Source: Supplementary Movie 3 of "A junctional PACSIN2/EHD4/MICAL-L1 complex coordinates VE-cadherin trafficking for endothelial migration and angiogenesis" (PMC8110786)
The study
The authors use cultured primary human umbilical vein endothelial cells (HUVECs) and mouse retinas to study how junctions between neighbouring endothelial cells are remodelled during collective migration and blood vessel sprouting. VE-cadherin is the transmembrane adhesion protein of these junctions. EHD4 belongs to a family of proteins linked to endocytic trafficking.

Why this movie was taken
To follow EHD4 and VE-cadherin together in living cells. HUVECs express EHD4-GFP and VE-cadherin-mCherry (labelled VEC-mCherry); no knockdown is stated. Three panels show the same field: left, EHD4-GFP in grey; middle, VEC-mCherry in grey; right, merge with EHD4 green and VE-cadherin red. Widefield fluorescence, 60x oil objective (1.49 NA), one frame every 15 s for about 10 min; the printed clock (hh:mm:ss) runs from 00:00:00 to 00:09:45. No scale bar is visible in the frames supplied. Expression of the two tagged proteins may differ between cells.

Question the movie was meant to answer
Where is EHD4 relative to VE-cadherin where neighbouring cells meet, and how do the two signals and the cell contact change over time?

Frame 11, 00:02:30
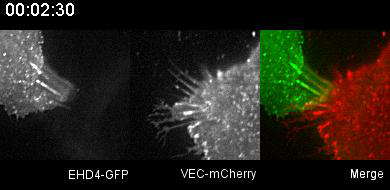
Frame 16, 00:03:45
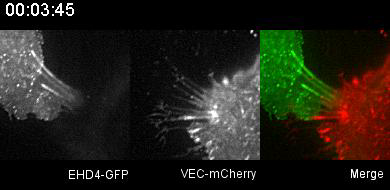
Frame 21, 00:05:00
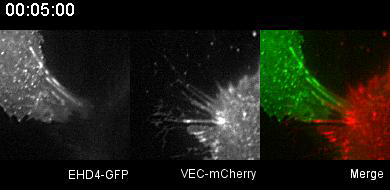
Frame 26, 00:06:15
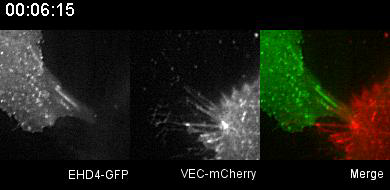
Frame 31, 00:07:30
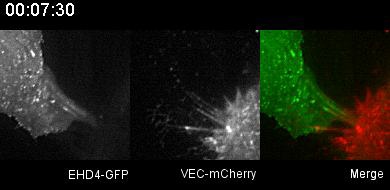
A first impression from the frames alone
EHD4 and VE-cadherin peak at opposite ends of the same strand. EHD4 is strongest where VE-cadherin is faint, beaded or has just ended, and weakens where the strand brightens toward the withdrawing cell (02:30, 05:00, 06:15, 09:15). As the continuous strand shortens from behind, the EHD4 zone moves forward with its end. This argues against simple co-enrichment with cadherin. The inference is that EHD4 reads membrane curvature, or marks cadherin bonds being taken apart. PACSIN2 at trailing finger ends is a known precedent for curvature reading. The order matters: EHD4 could arrive before cadherin fades and drive the loss, or arrive only after it.

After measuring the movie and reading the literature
EHD4 gathers at the rear of receding junctions
In one filmed contact where a blood-vessel cell pulls away from its neighbour, the trafficking protein EHD4 gathers towards the rear of some stretched contact fingers and moves forward as they shorten, which the authors already report.

When one endothelial cell pulls away from another, fingers of the leader remain embedded in the follower. The first reader proposed that EHD4 and VE-cadherin peak at opposite ends of each finger, that EHD4 moves with the shortening end, and that EHD4 therefore reads curvature or marks cadherin bonds coming apart.

Neither mechanism can be tested here: curvature, bond state, PACSIN2 and EHD4 loss are not in this movie, and only one contact is filmed. The general form of the opposition also failed. Strand by strand, with EHD4 corrected for follower brightness, the median correlation is about zero in frames 10-22, and clearly positive after frame 30 (0 of 12 lane-frames negative). In frames 16, 18 and 20 the two upper lanes are opposed in 6 of 6 readings, but the third runs the other way in 3 of 3. The whole-neck measurement agrees: opposed at frames 16 and 19, weak or absent at 10, 13 and 22, positive at 25-37. Stronger whole-band values are partly geometry.

What survives is a rear bias. In frames 15-22 the EHD4 peak lies behind the VE-cadherin peak in 20 of 22 lane-frames and ahead in none; later it is behind in only 9 of 18 and 6 of 12. The bundle's EHD4 peak moves from 65 at frame 16 to 96 at frame 28 and about 100-104 thereafter, as the leader withdraws. A lower strand with bright cadherin gathers little EHD4, so cadherin level alone does not predict it. Bleaching does not explain the cadherin fading.

EHD4 begins to rise before local cadherin has halved at 13 of 16 adjacent positions, and peaks after it at 13 of 16. These are not independent, and the match with loss rate barely clears its null after detrending. Cause and consequence stay open.

PACSIN2 in Movie 2 is opposed to VE-cadherin in 17 of 20 frames, fading from frame 16. No other movie shows EHD4.

The source paper already reports what survives. Its legend says EHD4 is recruited to the trailing end, Fig. 6c shows this sequence, and Supplementary Fig. 4 shows endogenous EHD4 there. Supplementary Fig. 6 shows that only a minority of junctions are EHD4-positive and that PACSIN2 depletion lowers this, so EHD4-poor fingers are expected. For PACSIN2, F-BAR dependence and arrival before internalisation were published in 2016, and a later paper scored 65% of its junctions as trailing-end. Curvature, acting through PACSIN2, is the plausible inference. Only an EHD4 profile and timing in one contact is left as new, and it is weak.

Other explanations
(1) EHD4 marks or drives cadherin disassembly as the direct cue: about 10%. For: overlap with loss at lag 0-30 s. Against: two moving fronts can give this, and the margin over the null nearly vanishes after detrending; EHD4 depletion makes junctions last longer and elongate, which fits aid to turnover but does not show bond cutting. (2) Geometry (follower thickness, leader glare) is the main source of the opposite gradients: about 10%, and certainly contributes. For: lane medians fall to about zero after correction; band means correlate at -0.58 to -0.94. Against: flank ratio in the neck is 0.9-1.26 while EHD4 reaches 2.1 at frame 19, and rods are discrete. (3) Untagged follower cadherin hides a match: about 5%; Movie 2 uses antibody-labelled VE-cadherin and still shows rear fading with PACSIN2, but that is a different protein. Curvature and disassembly are not exclusive.

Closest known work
Nearest: PMC8110786 (source, opened), which makes the trailing-end claim from this movie. PMC4947187 (opened): PACSIN2 at trailing ends of moving junctions, F-BAR dependent, higher with junction speed; Fig. 8 titled 'Pacsin2 association precedes VE-cadherin internalization', internalisation promoted once it leaves. Same arrangement, different protein. PMC13404086 (opened): PACSIN2 scored as over, mid or trailing end (beyond the VE-cadherin area), 65% trailing end; FIB-SEM resolves a leader invagination wrapped by the follower; SNX9 follows PACSIN2 by 170 s. PMC3946293 (keyword read; abstract): VE-cadherin trans-endocytosis; no EHD text found. Left as new: only an EHD4 profile and timing within one contact, which is weak.

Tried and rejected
Single-strand least-cost tracing jumped between strands, so a band and then fixed lanes were used. Band-mean correlation was rejected as geometry. The first reading, that opposition holds along the strands generally, was dropped after the lane test. Causal order is not claimed. Band peaks at frames 10, 14 and 30 (s=58, window edge), and frame 12 (s=79, off the later track), are not used for the forward shift. Lower-tip readings at frame 16 (mis-picked) and at 21 and 26 (EHD4 40 and 28, equal to flank) give no enrichment. Frame-34 and 38 lanes are few and give peak shifts of -18, +22 and -1 px. Tests that could not be run: curvature, PACSIN2 co-imaging, follower-cadherin label, EHD4 depletion with this pair. Movie 4 was not measured.

